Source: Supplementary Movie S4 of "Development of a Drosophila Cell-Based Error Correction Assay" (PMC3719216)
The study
The authors express human kinesin-5 (Eg5), a mitotic motor, in cultured Drosophila melanogaster S2 cells and test how the cells' spindles respond to STLC, a small-molecule inhibitor of human Eg5, with the aim of building an assay for correction of kinetochore-microtubule attachments.

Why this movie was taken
It follows a live mitotic cell that makes human Eg5-mCherry and still has its own kinesin-5, Klp61F (control RNAi). According to the matching figure legend, the cell was also treated with MG132, used to delay cells in metaphase. 1 µM STLC was added between the frames marked 00:00 and 02:27. Upper left: GFP-α-tubulin (microtubules; label "Tubulin"). Upper right: Eg5-mCherry (label "Human Eg5"). Lower left: merge, tubulin green and Eg5 red. Lower right: clock, read as min:s, from 00:00 to 48:28; 25 frames, on average about 2 min apart. Widefield fluorescence, room temperature. Scale bar 10 µm.

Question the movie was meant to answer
After STLC is added, does the amount or distribution of Eg5-mCherry change, does the shape of the spindle change, and if so, when?

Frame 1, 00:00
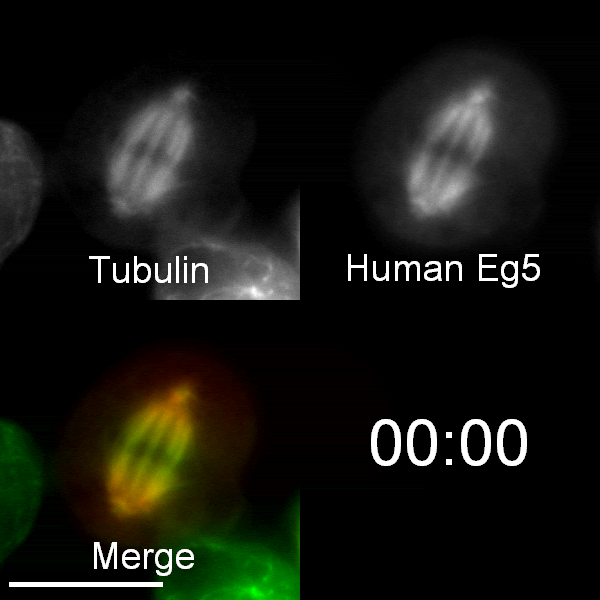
This S2 cell holds a bipolar metaphase spindle, and two kinesin-5 motors can act on it: its own Klp61F, which is not tagged here, and human Eg5-mCherry. Kinesin-5 is a four-headed motor that crosslinks antiparallel microtubules and walks toward their plus ends, pushing the poles apart against inward forces such as those from kinesin-14. STLC binds an allosteric pocket in the human Eg5 motor domain and leaves it weakly attached to microtubules. Klp61F is thought to be largely insensitive: monastrol, which uses the same pocket, inhibits it about 40-fold more weakly than Eg5 [PMC1448180]. The experiment therefore asks whether inhibited Eg5 leaves the spindle, and whether Klp61F can hold the poles apart without active human motor.

Before the drug, the poles are about 8 µm apart, with thick microtubule bundles, probably kinetochore fibres, running from each pole toward the equator. The dark gaps there probably mark unlabelled chromosomes, consistent with alignment and a metaphase delay by MG132. One pole is tightly focused and the other broader. Eg5 decorates the same bundles but is enriched at the poles, by about a third relative to tubulin, and weaker at the equator, with a dim soluble pool filling the cytoplasm. Most of the visible contrast is thus microtubule-bound motor, giving a clear baseline for any loss. Neighbouring cells carry GFP-tubulin but no obvious Eg5.

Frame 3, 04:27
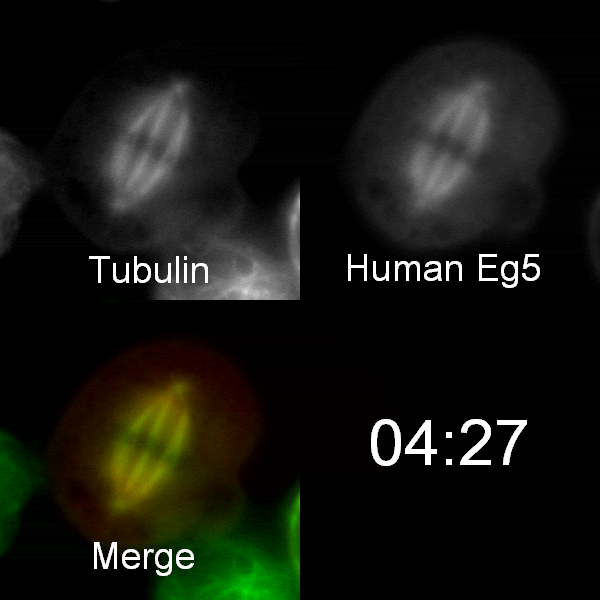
Human Eg5 is coming off the spindle within minutes of STLC addition, while the spindle stays bipolar. Eg5-mCherry on the bundles, above the cytoplasm, is about 15% weaker at 02:27 and 30% weaker at 04:27, whereas tubulin falls by less than a tenth. Over the same interval the cytoplasmic pool brightens by about a tenth and the cell's total Eg5 signal hardly changes. Motor is therefore moving from microtubules into solution rather than being destroyed or bleached, as expected if the drug traps its motor domains in a weakly bound state. The poles have lost their extra Eg5 and now carry no more, relative to tubulin, than the rest of the spindle. A clear fraction still follows the bundles, perhaps through incomplete inhibition or the motor's non-motor microtubule-binding sites.

The poles are about 8.5 µm apart, with the equatorial gaps still in place. The broader pole now tapers more, perhaps through inward focusing of its fibres or a slight tilt. Klp61F is probably holding the poles apart, although the remaining Eg5 could also help.

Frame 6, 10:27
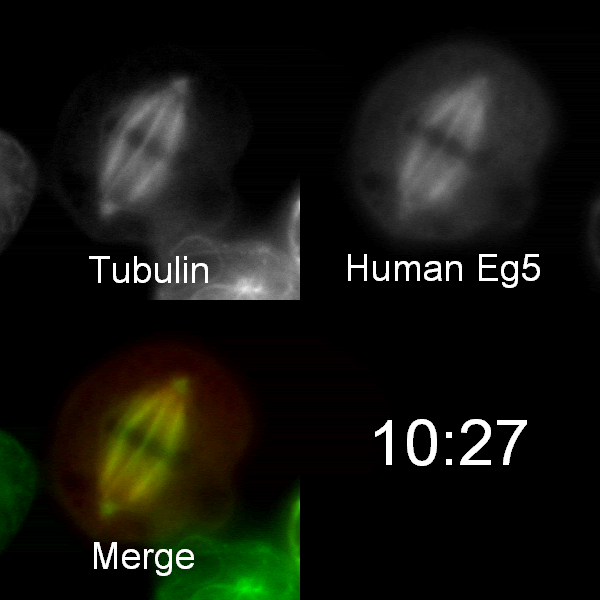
The spindle stays bipolar about ten minutes into the movie, even though part of its human Eg5 has been released; inward forces have not pulled the poles together. In a companion cell of this study that lacks Klp61F and relies on human Eg5, the same 1 µM STLC collapses the spindle toward a monopole within about six minutes of wash-in. Klp61F is therefore the likely source of outward force here. The poles have moved slightly apart, from about 8 µm at the start to 9.3 µm, although a spindle settling flatter into the focal plane would look the same.

Eg5 release has essentially stopped: relative to tubulin, the motor on the bundles has barely changed since 04:27, over a steady cytoplasmic pool. This suggests a new binding balance soon after STLC entry. Both pole tips now appear as small tubulin-rich foci with less Eg5 than the fibres, probably centrosomal microtubules that retain less motor. At the formerly broader pole, the focus sits to one side, with some fibres ending short of it. A microtubule bundle runs across the equator between two chromosome gaps, probably an interpolar bundle, a class that electron microscopy and tubulin staining find in S2 metaphase spindles [PMC6003134]. The gaps persist, so chromosomes probably remain aligned, with no sign of anaphase.

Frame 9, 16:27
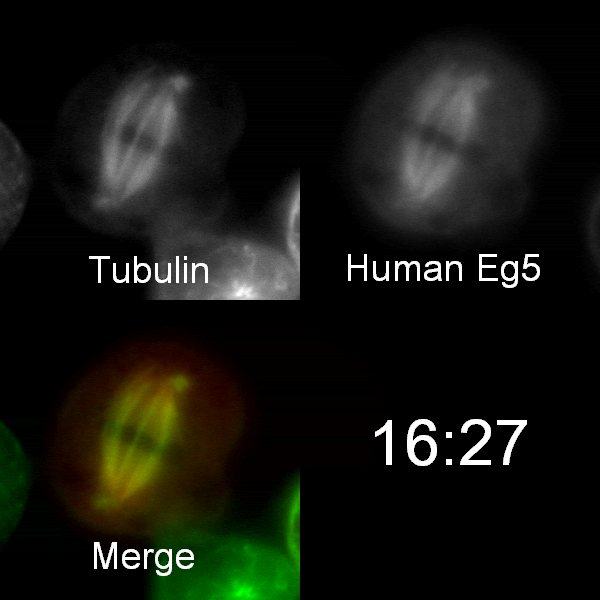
The spindle stays bipolar, but its fibre ends are becoming less tightly gathered onto the polar foci. The pole that was sharply focused at 10:27 begins to broaden by about 14:27. By 16:27 its tubulin-rich focus sits at one corner, while several bundles end beside it in a blunt, splayed edge. The opposite focus also lies off to one side, so the fibre array is now skewed by about 10° from the line between the foci. If these are centrosomes, their links to some kinetochore fibres have probably loosened. This need not be an effect of inhibited Eg5: in a companion S2 cell labelled only with GFP-tubulin, a centrosome already sits beside the fibre ends before any STLC is added. Prolonged metaphase or spindle tilt could also contribute.

The distance between foci remains about 9.3 µm, so this is reshaping without collapse, still consistent with Klp61F supporting the poles. Eg5 changes little further: a reduced fraction remains on the bundles, supporting the new binding balance. The equatorial gaps persist, with no sign of anaphase.

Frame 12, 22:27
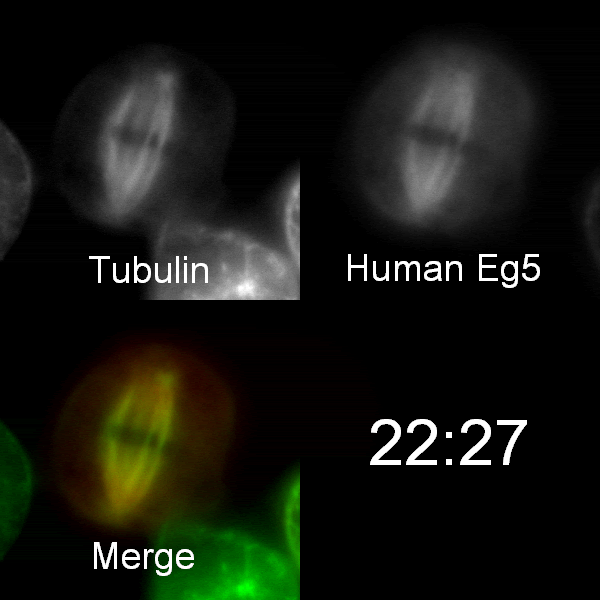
The spindle stays bipolar and in metaphase, and its earlier skew partly corrects. The line between its poles turns by roughly 13°, the chromosome plate turns the same way, and the bundles now run nearly along the pole axis, so the spindle has probably rotated as a whole while its fibres realigned. Its ends stay about 9 µm apart. The off-axis focus at the pole nearer the tubulin-bright neighbour fades by 20:27, and by 22:27 the bundles there taper to a shared tip. The opposite pole stays blunt, its dimmer focus still at one corner. The fibres may have been regathered at one pole, but spindle rolling or a centrosome leaving focus could look the same, so the loosening suggested at 16:27 was not a steady progression.

Eg5-mCherry shows no clear further loss and again brightens toward the tapered pole, probably because fibres converge there. The dark equatorial band extends slightly beyond the bundles into the cytoplasmic Eg5 pool, supporting chromosomes that exclude soluble motor and remain aligned. Klp61F probably still supplies much of the outward force.

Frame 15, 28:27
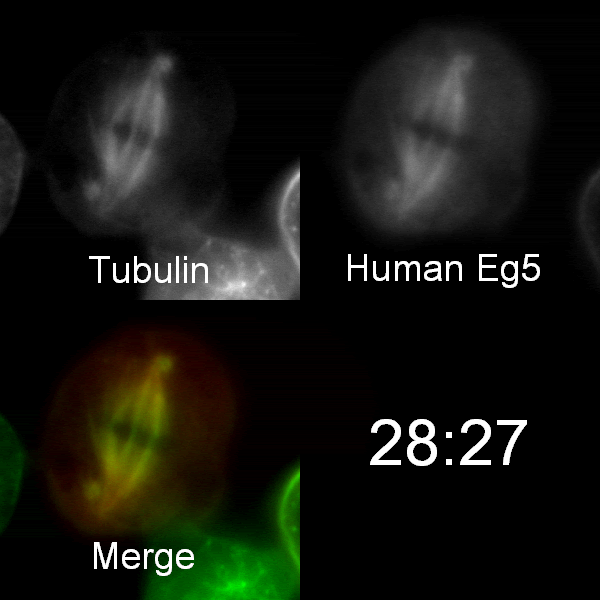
The spindle stays bipolar, but its two poles now appear to differ in how well they hold their fibres. The pole that was blunt at 22:27 looks drawn in: by 28:27 its bundles converge on a compact tubulin-rich focus. At the opposite pole, nearer the bright neighbour, a focus reappears between 26:27 and 28:27, about 1.5 µm to the side of the tip where most bundles end. If it is a centrosome, it is only loosely tied to those fibres. Its return suggests that it had left focus at 20:27–22:27, rather than that the fibres had been regathered there.

Cytoplasmic vacuoles in the same cell sharpen and its tubulin haze drops in that one step, so a shift of focal plane probably revealed much of the change at both poles; real fibre focusing by minus-end motors such as dynein or Ncd could add to it. The foci are about 9.4 µm apart, much as at 10:27, so outward support persists, probably largely from Klp61F. Eg5 stays on the bundles at its reduced level and now covers both foci about as densely as the fibres. The equatorial gaps persist, with no anaphase.

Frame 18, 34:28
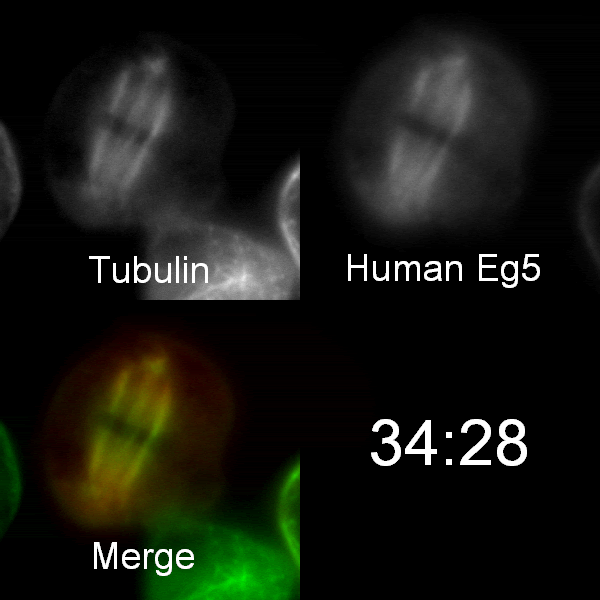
The spindle's fibre ends spread apart again without the spindle shortening, so the tight convergence seen at 28:27 did not last. By 30:27 one bundle already ends almost 3 µm from the compact polar focus, short of it and to one side, and by 34:28 that focus is dimmer and irregular at one corner of a blunt pole. The focus near the bright neighbour fades after 30:27, leaving a broad end there too. The main bundles now run nearly parallel, giving the spindle a barrel shape.

Rolling or a slow drift of focus may explain the fading foci, but the detached bundle at 30:27 lies in the same plane as a sharp focus and is harder to dismiss. Weak links between kinetochore fibres and centrosomes would leave such blunt poles; nothing here ties them to STLC.

Eg5 on the spindle as a whole keeps its reduced level, with no clear further release, but the polar foci now carry slightly more of it relative to tubulin than the fibres do, reversing their early depletion. The foci remain about 9 µm apart, and the single, undivided chromosome band argues against anaphase.

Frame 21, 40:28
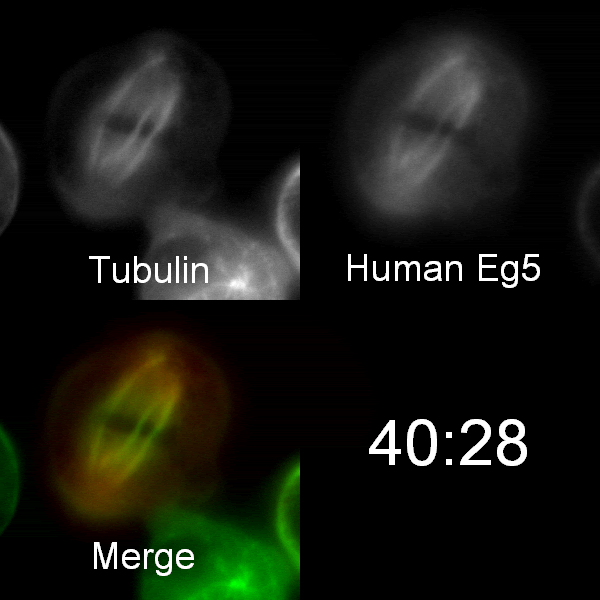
The spindle remains bipolar and in metaphase, but its fibres now converge more at one end and lie obliquely to the chromosome plate. From 36:28 the bundles lean progressively, turning by roughly 10°, while the dark equatorial band turns little. By 40:28 an outer bundle arcs to a tip at the pole away from the bright neighbour, while another stops short of it; the opposite end stays splayed, with no focus in view. The cell's cytoplasmic vacuoles blur over the same frames, so that pole has probably slipped out of the focal plane, and the lean may partly reflect tilt.

A microtubule bundle again stands out across the equator between two chromosome gaps, as at 10:27, and carries little Eg5. It is probably an interpolar or bridging fibre, where Klp61F could crosslink antiparallel microtubules and push, although overlapping fibres at different depths could look similar.

Spindle length cannot be read with one focus out of view, but the bundles still span about 8.5 µm, without collapse. Eg5 on the spindle shows no clear further release, and the visible pole now carries clearly more of it relative to tubulin than the fibres do. The undivided equatorial band gives no sign of anaphase.

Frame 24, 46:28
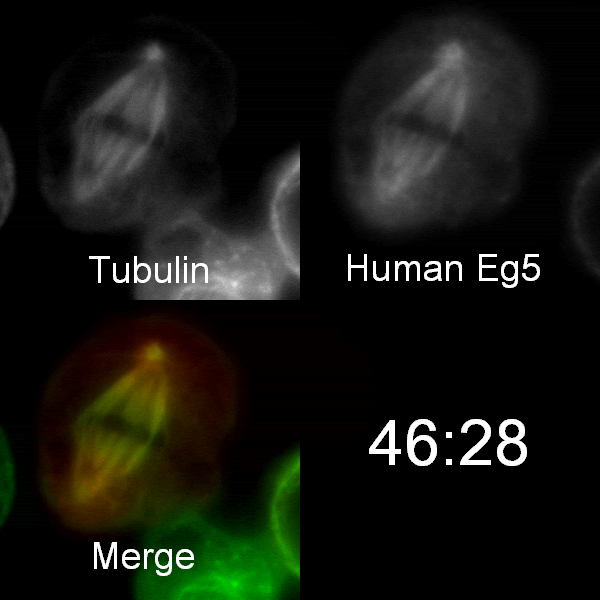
The spindle is still bipolar and in metaphase, and its fibres again converge on a compact polar focus, so the splaying seen from 34:28 to 42:28 was not a lasting loss of that pole. At 42:28 the bundles at the pole away from the bright neighbour still fan apart. By 44:28 they run to one focus, probably a centrosome, and hold there at 46:28; the opposite end narrows to an off-axis tip. Minus-end motors such as dynein or Ncd could gather fibres, but the cell's own vacuoles sharpen and its tubulin haze halves in the same step, so a focal shift probably revealed much of this.

With both ends visible, the poles are about 10 µm apart, a little farther than the 9 µm last measurable at 34:28, so there is no collapse, consistent with Klp61F support. Eg5 stays on the fibres and is clearly concentrated at the focus, where its signal is over half again as strong as at 10:27 although the spindle average has not risen. Bound motor has thus moved back toward the poles, perhaps carried by minus-end transport or poleward microtubule flux. The single dark chromosome band remains undivided, with no anaphase.

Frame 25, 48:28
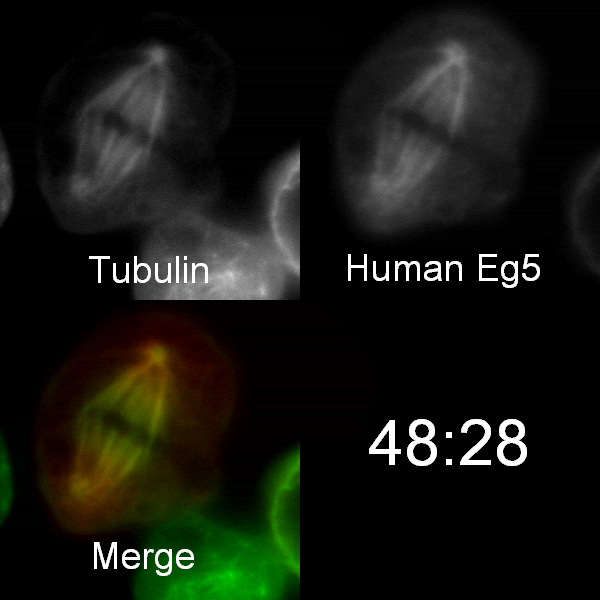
The spindle ends the movie bipolar and in metaphase, about 46 minutes or more after STLC, with only small changes since 46:28. The focus at the pole away from the bright neighbour loosens slightly, while at the opposite pole a clearer focus appears at one corner, with several fibres ending beside it. Fibres and the chromosome band both look crisper, so a small focal shift probably explains much of this. The poles remain about 10 µm apart.

Reduced Eg5 still lines the fibres and gathers at both poles, above a cytoplasmic pool. Most release therefore came within about four minutes of the movie's start, and the cell's total Eg5 signal is nearly what it was then, whereas pole shape fluctuated later without a lasting change. Klp61F probably sustains bipolarity: in a companion Klp61F-depleted cell, where human Eg5 held the spindle open, the same STLC dose collapsed it within minutes, so the Eg5 still bound here is unlikely to be enough by itself. Because MG132 blocks anaphase, the undivided band says little about attachment errors.

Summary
Kinesin-5 crosslinks antiparallel microtubules and pushes spindle poles apart against inward-acting motors. This S2 cell has two versions: endogenous Klp61F, unseen here, and human Eg5-mCherry, which STLC inhibits. At 00:00 a bipolar metaphase spindle, its poles about 8 µm apart, carries Eg5 on its thick fibres, enriched at the poles. After STLC, Eg5 on the fibres falls by about 15% by 02:27 and 30% by 04:27 while the cytoplasmic pool brightens, so motor moves from microtubules into solution. From then on a reduced fraction stays bound, in steady proportion to tubulin, but it shifts: the polar foci are Eg5-poor at 10:27 and Eg5-rich again from about 34:28. The spindle never collapses; its poles are about 9.3 µm apart from 10:27 and about 10 µm at the end, probably because Klp61F, thought to be largely STLC-insensitive, still pushes. Fibre ends look splayed from about 16:27, focused at one pole at 28:27, barrel-shaped by 34:28 and focused again at 44:28–48:28. Both returns to focus coincide with focal shifts, so much of this cycle is probably optical. The chromosome band stays undivided, as expected under MG132.

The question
The movie answers it largely. Eg5 distribution changes early: fibre signal falls and cytoplasmic signal rises between 00:00 and 04:27, then settles. The amount does not detectably change, since total Eg5 signal in the cell stays within about 4% of its starting value. Release is incomplete, and bound Eg5 is still obvious at 48:28, above all at the poles. The spindle stays bipolar and does not shorten; it lengthens by about 1 µm in the first ten minutes and is slightly longer still at the end, though flattening into the focal plane could give the same reading. Pole shape fluctuates from about 14:27 onward, reversibly and partly through focus, so it cannot be assigned to STLC. One cell without a vehicle control cannot establish what maintains bipolarity, but the study's companion movie of a Klp61F-depleted cell, whose Eg5-supported spindle collapses within about six minutes of the same dose, points to Klp61F.

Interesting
First, some Eg5 stays on fibres throughout and returns to the poles late. Non-motor sites, incomplete inhibition or Klp61F-containing complexes may hold it; the rapid collapse at this dose without Klp61F shows that whatever activity remains does not suffice alone. In Klp61F-depleted companion cells the bound Eg5, relative to tubulin, drops to about half or less, against about three quarters here, which would fit retention helped by Klp61F or by an intact bipolar array, though cells differ. Persistence and polar return are clear; the cause is unknown. FRAP, an STLC dose series and motor- or tail-mutant Eg5 would help separate these, and dynein depletion would test the polar return.

Second, polar foci sometimes sit about 1.5–3 µm from the nearest fibre ends (16:27, 28:27, 30:27). Centrosomes may be loosely tied to kinetochore fibres. A companion cell labelled only with GFP-tubulin shows such an off-axis focus before STLC, so the drug is not needed. Confidence is moderate, since rolling can mimic this. A centrosome marker with three-dimensional imaging, with and without STLC, would test it; dynein or Ncd depletion would probe the linkage.

Third, a microtubule bundle crosses the equator between chromosome gaps from the first frame, most clearly at 10:27 and 40:28. It could be an interpolar or bridging fibre on which Klp61F pushes. Such bundles are common in S2 metaphase spindles, about six per cell [PMC6003134]. Confidence is moderate that it is one of these and low that Klp61F acts there. Tagged Klp61F, plus-end comets running both ways along it, or electron tomography would test it; the PRC1 homologue Feo would not help, as it does not mark these bundles in metaphase [PMC6003134].

